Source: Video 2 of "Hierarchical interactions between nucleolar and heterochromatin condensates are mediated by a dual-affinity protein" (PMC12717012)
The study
The authors use live imaging, genetics and simulations to ask how two nuclear compartments, the nucleolus and pericentromeric heterochromatin (PCH), come to be arranged relative to each other during Drosophila embryonic development.

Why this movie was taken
It is the first of a series of time-lapse movies covering nuclear cycles 13 to 17. It shows a live embryo in cycle 13, one of the syncytial division cycles before cellularization, with no experimental perturbation described. The embryo carries two transgenes: GFP-HP1a, a heterochromatin protein marking PCH, displayed in magenta; and RFP-Fib (Fibrillarin), a nucleolar protein, displayed in green. The display colours are not the fluorophore colours. Single panel; each frame is a maximum intensity projection of a confocal (Airyscan) z-stack. The printed clock runs from 0 to 16 min; in the matching figure, time is counted from mitotic exit. Scale bar 5 µm.

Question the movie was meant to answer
How are HP1a and Fib distributed in the nuclei over cycle 13, how does this change with time, and where are the two signals relative to each other?

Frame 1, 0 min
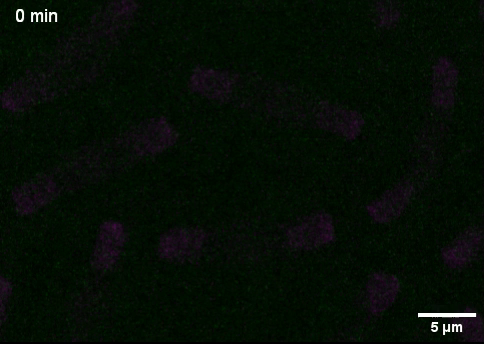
This is a Drosophila embryo in its syncytial stage, where nuclei share one cytoplasm and divide nearly synchronously using maternal proteins. HP1a binds H3K9-methylated chromatin, abundant in the satellite repeats around centromeres, and gathers it into PCH. Fibrillarin, which methylates ribosomal RNA, reports nucleolar assembly. The rDNA arrays that seed nucleoli lie within the heterochromatin of the X and Y, so the two compartments are genomic neighbours. Both must be rebuilt after each mitosis, here within a short interphase; the movie asks when each appears and where they settle relative to one another.

The nuclei are now leaving mitosis. HP1a weakly marks paired, elongated sister chromatin masses, about 10–12 µm apart, with a fainter trail joining several pairs, as in late anaphase or telophase. The trail is probably soluble HP1a in the spindle midzone, which remnants of the spindle envelope partly enclose in these embryos. HP1a forms no distinct foci, though some masses look slightly brighter at the poleward end, where centromeres lead. In other work, mitotic H3S10 phosphorylation releases most HP1a from chromatin. Fibrillarin stays dim and dispersed, neither concentrated on chromosomes nor gathered into bodies, so no nucleolus is detectable yet.

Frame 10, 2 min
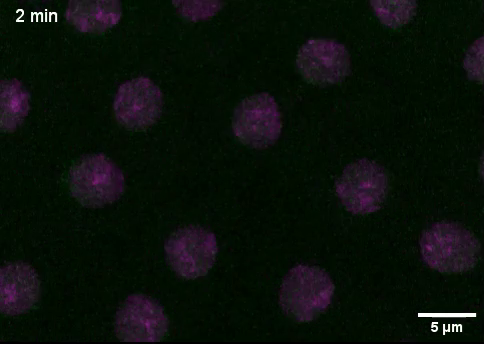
The daughter nuclei have re-formed and are importing protein, and HP1a is starting to concentrate on heterochromatin. Within the first minute the elongated chromatin masses and their connecting trails give way to separate, compact nuclei with about twice the HP1a signal, spread almost evenly. By 2 min these have rounded and swollen from roughly 3.5 to 4.5 µm across, about a doubling in volume, as expected if a sealed envelope with working pores is drawing in protein and water while chromatin decondenses.

HP1a now forms small, irregular bright patches above a diffuse nuclear pool, several per nucleus and often clustered. Loss of mitotic H3S10 phosphorylation probably lets HP1a rebind H3K9-methylated repeats, with HP1a self-association helping to hold them together. The patches are still poorly defined, so PCH is nascent.

Fibrillarin import starts later: at 1 min the nuclei hold no more Fibrillarin than the cytoplasm, but by 2 min they hold about 1.7 times as much. The cytoplasm has not yet darkened measurably, as expected while the nuclei are a small sink in a large shared pool. Fibrillarin forms no clear body, so HP1a enrichment becomes visible before nucleolar assembly.

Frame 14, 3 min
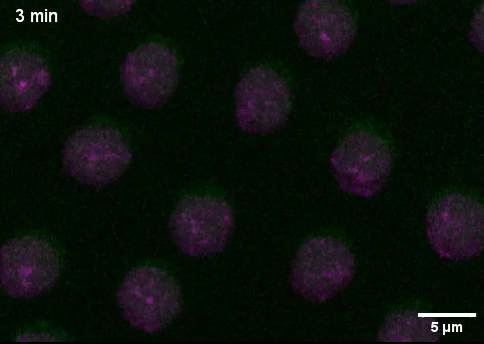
The nuclei are still swelling, and HP1a is condensing from loose patches into smaller, sharper foci. Nuclear diameter rises from about 4.5 to 5.3 µm, roughly a 1.7-fold gain in volume if they are near-spherical, which fits continued import and chromatin decondensation. In several nuclei HP1a now forms one to three compact spots over a weaker nuclear pool. Probably HP1a is accumulating on repeats while neighbouring pericentromeric regions draw together, but other nuclei still show only faint patches or streaks, so PCH assembly is uneven.

Fibrillarin has become more evident throughout the nucleoplasm, now about twice the cytoplasmic level, supporting ongoing import, yet it forms no bodies: an imported pool precedes any visible nucleolus. Its faint crescent on the same side of nearly every nucleus is probably an offset between channels, since the nuclei shifted together by about 2 µm in that direction, rather than a perinuclear pool. That shared shift could reflect post-mitotic cortical flow or simple embryo drift.

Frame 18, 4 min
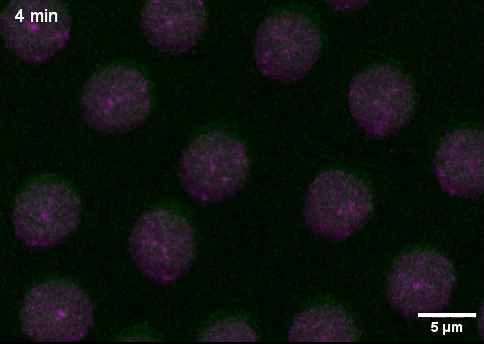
The nuclei keep expanding as import and chromatin decondensation probably continue, though less fast, while HP1a resolves into small PCH foci without a clear gain in overall brightness. Nuclear diameter rises from about 5.3 to nearly 6 µm, a 1.3-fold volume gain against about 1.7-fold in the minute before, and outlines become rounder. In one nucleus where HP1a lay in a streak across the middle, it now forms a compact spot; most others hold one to three spots over a smoother pool. Probably stretched pericentromeric regions are relaxing and clustering, although nuclear rotation or spreading chromatin could also change the projected pattern. Weak spot contrast suggests most nuclear HP1a is still outside PCH.

Fibrillarin fills the nucleoplasm without forming bodies, so nucleolar assembly still lags import.

All nuclei moved together by about 5 µm, keeping their spacing, as in cortical flow or embryo drift. The matching HP1a-rich rim opposite the Fibrillarin crescent supports a channel offset, not two polarized pools.

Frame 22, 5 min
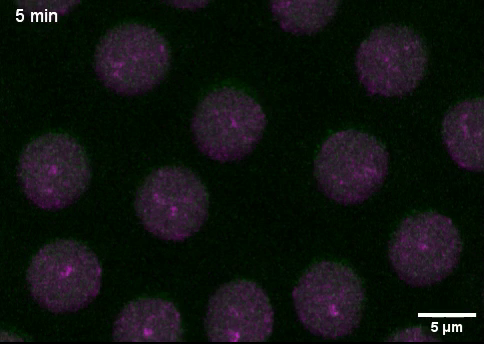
Nuclear growth keeps slowing while HP1a continues to gather into PCH, still without a visible nucleolus. Nuclei widen from about 5.8 to 6.1 µm, roughly a 1.2-fold volume gain against 1.3-fold in the minute before, so the fast post-mitotic phase of import and decondensation is easing gradually.

In one nucleus HP1a shifts from several small spots and a curved streak to one main spot; in another, an existing spot becomes larger and slightly elongated, as if two adjoining domains were touching. Pericentromeric regions may be meeting and coalescing, or HP1a may be accumulating locally; rotation in projection could mimic either. Other nuclei keep separate foci or a loose row of patches, so PCH assembly remains uneven, over a substantial diffuse pool.

Fibrillarin remains spread through the nucleoplasm, neither enriched at nor clearly excluded from HP1a foci. Its edge crescent thins as the shared drift slows to about 3–4 µm, supporting motion between channel acquisitions as its cause.

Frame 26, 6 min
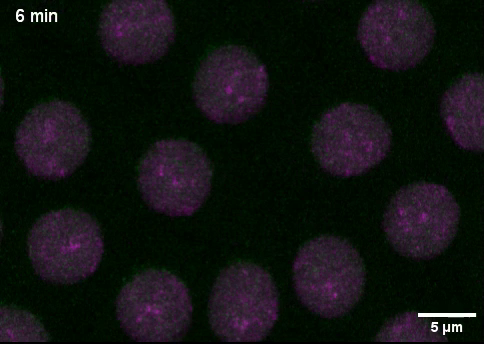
Nuclear expansion is nearly levelling off, and HP1a foci in several nuclei are looser, so early PCH domains are not simply growing and merging. Nuclei widen only from about 6.3 to 6.5 µm, roughly a 1.1-fold volume gain, which suggests that net import and decondensation are nearing balance.

In the nucleus whose HP1a domain was compact and elongated, HP1a now lies in a thinner, weaker streak with short branches. A neighbour's single bright focus becomes a row of small spots, and another nucleus goes from one clear spot to two, while one nucleus keeps a distinct round focus. The coalescence I suggested at 5 min was therefore not stable, or was partly projection overlap. Pericentromeric regions probably still move and separate easily, with HP1a weakly held. Local unfolding, perhaps during replication, is possible; rotation or a focus change could also contribute.

Fibrillarin remains diffuse in the nucleoplasm, with no nucleolar body and no clear relation to HP1a foci.

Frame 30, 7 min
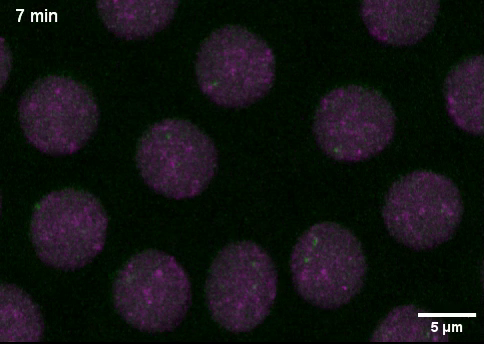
Nucleolar assembly has begun: for the first time Fibrillarin leaves its purely diffuse state and gathers into small bodies, roughly half a micrometre across. They appear within the same minute in at least five nuclei, one or two per nucleus, while others show only hints. That near-synchrony suggests a shared trigger, such as onset of rRNA transcription or imported Fibrillarin reaching the level needed to condense. In other studies of these embryos, active rDNA seeds such bodies at a defined time; two rDNA arrays per nucleus would fit a maximum of two bodies, though the arrays are not labelled here.

The new bodies do not coincide with the brightest HP1a foci, and HP1a just around them is scarcely higher than at matched positions elsewhere in the same nuclei, so nucleolus and main PCH seem to start apart. The channels are now offset by only about 0.2 µm, too little to create that separation.

HP1a foci have meanwhile weakened in nearly all nuclei, and the branched streak has lost its bright core, although the nuclear HP1a pool has not fallen. Rotation would not do this everywhere at once, and the new Fibrillarin bodies argue against lost focus. Satellite repeats are known to decompact as they replicate in cycle 13 (PMC5963817), so replication is a plausible cause, though it is not reported here. Nuclei grow slightly, to about 6.7 µm.

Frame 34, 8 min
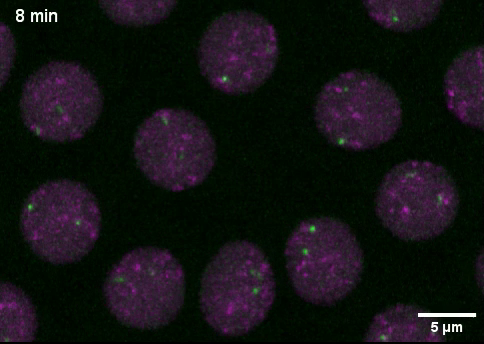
The nucleolar bodies are growing in place, and every complete nucleus now has two. Bodies seen at 7 min persist at similar positions within their nuclei and grow brighter, while new ones appear in nuclei that had shown only hints. Partners stay apart, about 1.5 to 4.5 µm, so each is probably nucleated by its own rDNA array and recruits Fibrillarin from the nucleoplasmic pool, which has begun to dim slightly. This strengthens the two-array reading, though rDNA is unlabelled. Some bodies are round and bright, others dim and elongated, perhaps because arrays differ in activity or chromatin extension.

HP1a has re-gathered into sharper, more numerous foci, so the scattering at 6–7 min was temporary. The recovery is stronger in nuclei toward one side of the field, as if they were slightly ahead in the cycle. A few Fibrillarin bodies now border or partly overlap an HP1a patch, while the brightest mostly sit in HP1a-poor nucleoplasm: HP1a around the bodies is only slightly above matched positions elsewhere, so association is beginning but not general. The channel offset has vanished as the embryo slowed, so these positions are reliable in projection. Nuclei grow only slightly.

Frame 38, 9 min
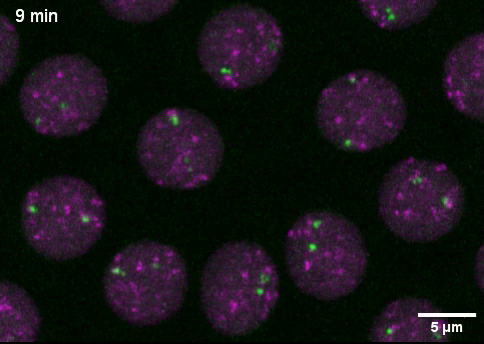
HP1a is now condensing into sharper PCH domains while the nucleoli keep growing beside some of them. In most nuclei, HP1a's loose patches have become compact, brighter spots, often eight or more, over a persistent diffuse pool. Probably more HP1a is binding its repeats, or the repeats are compacting again after replication; a focus change could add some sharpness. The domains stay scattered, so PCH is maturing at many separate sites rather than merging into one chromocentre.

Fibrillarin bodies hold their places and most enlarge, their combined area per nucleus nearly doubling, consistent with continued recruitment at rDNA. Several are lobed or paired: one round body becomes a short doublet, and a dim one resolves into two dots. "Two bodies" is therefore better read as two sites, each perhaps holding several condensates along an extended or replicated array.

More Fibrillarin bodies now touch or partly overlap HP1a, one beneath an HP1a cap, and HP1a around the bodies is about a tenth higher than at matched positions elsewhere. Others remain apart, so association is increasing without being general. Nuclei widen to about 7.1 µm, so growth continues modestly.

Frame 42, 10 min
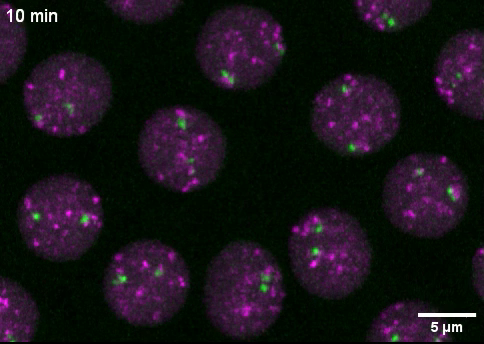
PCH continues to mature around largely stable nucleolar sites, and the two compartments now lie side by side more often. HP1a foci stand out more strongly from the nuclear pool in nearly every nucleus, probably as HP1a accumulates on its repeats and the chromatin compacts, though a small focus change could add contrast. They remain scattered, with no sign of a single chromocentre.

Fibrillarin bodies keep their approximate places, and several dim ones brighten, so the paired sites are becoming more alike. One doublet tightens into a single compact body, while another body elongates into two lobes along the flank of an HP1a patch. Nucleoli are therefore still reshaping, perhaps as condensates fuse or follow the moving rDNA.

HP1a is now clearly more concentrated around Fibrillarin bodies than at matched positions in the same nuclei, so their proximity exceeds what scattered PCH foci would give by chance. Most contacts are edge to edge rather than full overlap, suggesting adjacent but distinct compartments; projection can still create apparent contact. Nuclei reach only about 7.2 µm, a volume gain near 5%, so growth is slow.

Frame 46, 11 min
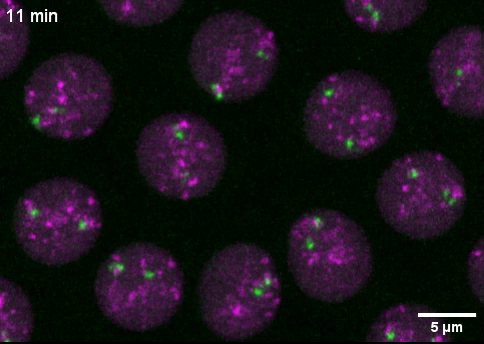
The nucleoli are now remodelling around local PCH rather than simply enlarging, and their contacts with it remain changeable. Each nucleus keeps its two Fibrillarin sites, but several change shape. In one, an elongated body on an HP1a patch opens into two lobes with HP1a between them; in another, a body beside PCH resolves into two dots along the HP1a border. Extended rDNA, unlabelled here, could carry separate condensates with heterochromatin running between or alongside them; rotation in projection could also expose such an arrangement.

HP1a enrichment around Fibrillarin bodies is slightly stronger than a minute ago, and overlap increases in two or three nuclei, yet some bodies still lie clear of their nearest HP1a neighbour. Contact is therefore common but neither universal nor obviously locked in.

Away from nucleoli, HP1a domains cover more of the nucleus in most cases, some as broader patches or short streaks, while their contrast over the pool stays as high as at 10 min. PCH has thus reached a plateau rather than weakened; the streaks could be merging foci or the earliest chromosome condensation. Nuclei reach about 7.3 µm, so growth continues slowly.

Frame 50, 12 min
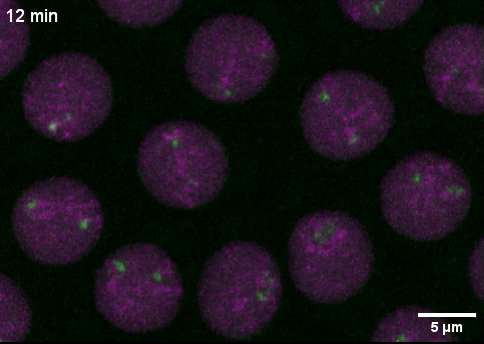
The nuclei appear to be entering prophase: HP1a is leaving PCH and nucleolar bodies are starting to come apart. Within a minute nearly all the sharp HP1a foci fade in every nucleus, losing about four-fifths of their area, while the diffuse nuclear pool stays about as bright and total nuclear HP1a falls only slightly, so HP1a is mainly redistributing within the nucleus. Mitotic kinases are the likely trigger, with Aurora B phosphorylating H3S10 and weakening HP1a binding to methylated repeats. The synchrony fits the shared cytoplasmic cell-cycle clock. HP1a remains confined in round nuclei of about 7.5 µm, so the envelope is still a barrier. Faint HP1a streaks in some nuclei may be condensing chromosomes.

Fibrillarin bodies dim by almost half and shrink a little but mostly keep their sites, perhaps as mitotic CDK1 activity begins to shut down rRNA transcription; in one nucleus they loosen into a patchy cluster. Fibrillarin therefore outlasts most PCH foci, and several remaining HP1a patches lie beside it.

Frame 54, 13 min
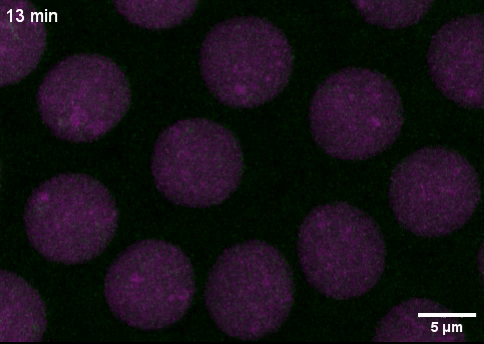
The nucleoli have disassembled, and Fibrillarin is beginning to leave the nuclei. Within this minute Fibrillarin loses its bodies in every nucleus, keeping at most a faint haze at one or two former sites. If the bodies had simply dissolved inside a sealed nucleus, the nucleoplasm should have held steady or brightened. Instead its Fibrillarin excess over the cytoplasm falls by about a third, while cytoplasmic Fibrillarin rises slightly. Swelling to about 7.7 µm explains only part of that dilution. Rising CDK1 activity probably stops rRNA transcription, loosens the condensates and weakens retention by the pores or import.

HP1a has also spread further, and nearly all PCH foci and the prophase-like streaks have merged into an even nuclear pool. A few weak HP1a patches persist, one or two per nucleus in some nuclei, and at least one lies near a former Fibrillarin body. HP1a remains sharply confined, with no gain in the cytoplasm, so its barrier or its chromatin retention outlasts that of Fibrillarin. Stepwise pore disassembly, described in C. elegans embryos (PMC10355831), could produce such a difference.

Loss of both proteins is greatest toward the side of the field where HP1a foci recovered first at 8 min. That graded timing fits a mitotic wave of the kind known in these embryos (PMC3813724).

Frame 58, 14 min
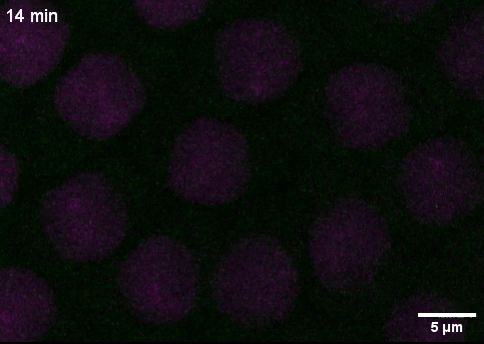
The nuclear envelope barrier is probably failing as the nuclei move toward metaphase. Within this minute nuclear HP1a falls by almost half in every nucleus and its sharp boundary becomes frayed, while Fibrillarin loses the rest of its nuclear enrichment and ends level with, or just below, the cytoplasm. Both proteins rise outside: cytoplasmic Fibrillarin brightens, and cytoplasmic HP1a, barely detectable a minute ago, increases several-fold although it stays faint. Loss from the nucleus with a gain outside fits leakage through pores opened by mitotic kinases; bleaching or defocus alone would not raise the cytoplasmic signal. Fibrillarin's escape, begun by 13 min, is now complete, whereas HP1a's is under way.

HP1a is still enriched in the nuclear region, so mixing is incomplete. In other work, Drosophila embryos keep much of their envelope around the spindle, which could slow its escape. The regions shrink from about 7.7 to 7.1 µm and some become angular, perhaps as nuclear contents are lost and spindle microtubules press on the envelope.

The last PCH patches are now faint smudges, with one short HP1a streak. Chromosomes remain unresolved, so the exact mitotic stage is uncertain.

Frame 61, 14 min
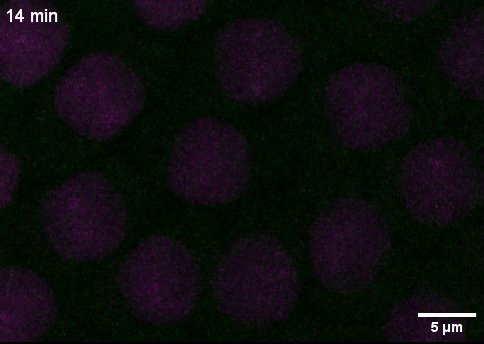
The nuclei show no new biological change here. The clock still reads 14 min, and the HP1a remnants, frayed nuclear edges and Fibrillarin haze all match down to the fine grain, so this is the same time point held on screen rather than a pause in mitosis. It therefore cannot show whether HP1a escape is continuing or how fast. The last reading stands as provisional: HP1a is still enriched in the nuclear regions, no nucleolar bodies remain, and the envelope barrier is probably failing. A further fall in nuclear HP1a at the next time point would support leakage, while a stable level would suggest that a partly retained envelope is holding the protein in.

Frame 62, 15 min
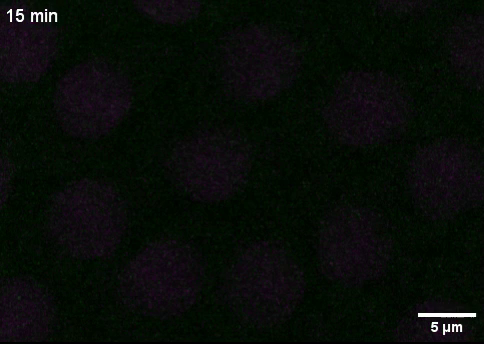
The nuclei continue to lose HP1a as mitosis advances, which meets the test set at 14 min and supports leakage through an opening envelope. HP1a falls by a further 45% or so in every nuclear region within the minute, while the cytoplasmic Fibrillarin haze dims only slightly, so a general loss of focus is unlikely. Cytoplasmic HP1a holds near its new level instead of rising again, so the escaping protein is probably spreading into deeper cytoplasm outside the imaged layer; bleaching could add a little. The regions shrink from about 7.1 to 6.7 µm, and several have ragged or notched margins, probably as their contents escape and spindle microtubules push in.

HP1a still remains above the cytoplasm in a rounded territory, so escape is slower than free diffusion would allow. A partly retained spindle envelope, as described in other studies of these embryos, could hold it back.

The last PCH smudges and the short HP1a streak have gone, leaving a nearly even pool, and Fibrillarin forms no bodies. Neither compartment is now detectable. The HP1a regions have not elongated and no chromosomes stand out, so prometaphase is likely but unproven.

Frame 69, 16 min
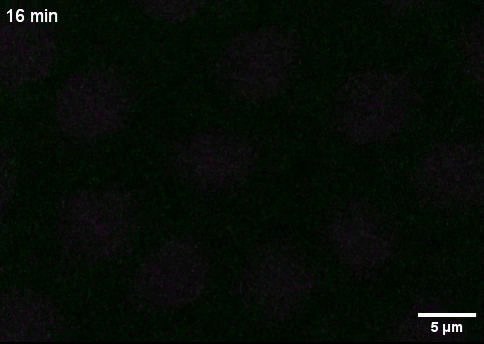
The nuclei are probably moving from prometaphase toward metaphase: HP1a drops again in every one and its territory loses its round shape. Most regions become ragged or angular, and two are now flattened or elongated, roughly 6.5 by 5 µm. That fits a spindle reshaping the space within a partly open envelope, with HP1a still leaking out. Its slight enrichment over the cytoplasm shows that mixing remains incomplete.

In at least two nuclei, HP1a is weakly brighter in a short central streak or band. This may be residual HP1a on chromosomes gathering at a plate, but the signal is close to noise and neither chromosomes nor spindle are labelled. No paired masses have appeared, so anaphase has not visibly begun.

Fibrillarin stays a dispersed haze without bodies. The embryo thus ends the cycle without detectable PCH domains or nucleoli, much as it began, after their brief assembly into adjacent but changeable compartments.

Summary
Nuclei sharing one cytoplasm build and dismantle two chromatin-seeded compartments in one short cycle. HP1a gathers on methylated pericentromeric repeats, while Fibrillarin probably condenses where rDNA becomes active. At 0 min, HP1a weakly marks separating sister chromatin masses and neither compartment is visible. HP1a concentrates in the re-formed nuclei by 1 min and Fibrillarin enters by 2 min; by 2–3 min the nuclei swell and gain small HP1a foci over a diffuse pool. These foci loosen around 6–7 min and return, sharper and more numerous, by 8–9 min. Fibrillarin fills the nucleoplasm first, then forms bodies at 7 min, with two sites in every complete nucleus by 8 min. From 9 to 11 min the nucleoli enlarge and reshape among scattered PCH domains, often touching them. At 12 min most PCH foci fade. By 13 min the nucleolar bodies have gone, probably under mitotic kinase control, and Fibrillarin has begun to leak out while HP1a is still confined to round nuclei. From 14 to 16 min HP1a escapes too and nuclear outlines fray, consistent with the envelope opening as mitosis proceeds.

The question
HP1a goes from diffuse (0–1 min) to small foci (2–5 min) to many bright, scattered PCH domains (9–11 min), then disperses (12–13 min). Fibrillarin stays diffuse until 7 min, forms two main sites per nucleus from 8 to 11 min, and has lost its bodies by 13 min. The bodies are distinct from PCH: at 7 min HP1a around them is no higher than elsewhere in the nucleus, but from 8 to 11 min it rises to about a fifth above matched positions, so nucleoli and PCH come to lie side by side more than chance predicts. Some bodies remain separate, no nucleolus is surrounded by PCH, and no chromocentre forms. In the series' cycle 14 movie, PCH later gathers beside the nucleolus, so cycle 13 may simply end too soon. Distribution and timing are clear; relative position is less so, because projection can create apparent contact and one embryo is shown. The channel offset seen during early drift has gone once both compartments exist.

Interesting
First, HP1a foci loosen at 6–7 min, then sharpen. Early PCH may be briefly opened by replication, since satellite repeats are known to decompact as they replicate in cycle 13 (PMC5963817). The loosening itself is fairly certain, because nearly all nuclei show it while their HP1a pool holds; the cause is moderately likely. Imaging PCNA and a labelled satellite repeat with HP1a in full 3D would test this.

Second, the two Fibrillarin sites often differ in brightness and can split into doublets or lobes. rDNA arrays may differ in activity, with one array carrying several condensates. The splitting is fairly certain, its cause is not. Labelling rDNA and nascent rRNA in embryos of known sex, or lacking one array, would test it.

Third, disassembly is stepwise and graded across the field. PCH foci fade first, then nucleolar bodies dissolve as Fibrillarin begins to leave the nucleus, and HP1a escapes about a minute later, remaining enriched in the former nuclear region through 16 min. PCH dissolution therefore does not need visible envelope opening, but nucleolar dissolution cannot be separated from early leakage at this frame rate. I am confident of the order, less of the mechanism. An inert nuclear reporter, an envelope marker, faster imaging and acute CDK1 or Aurora B inhibition would separate these steps.

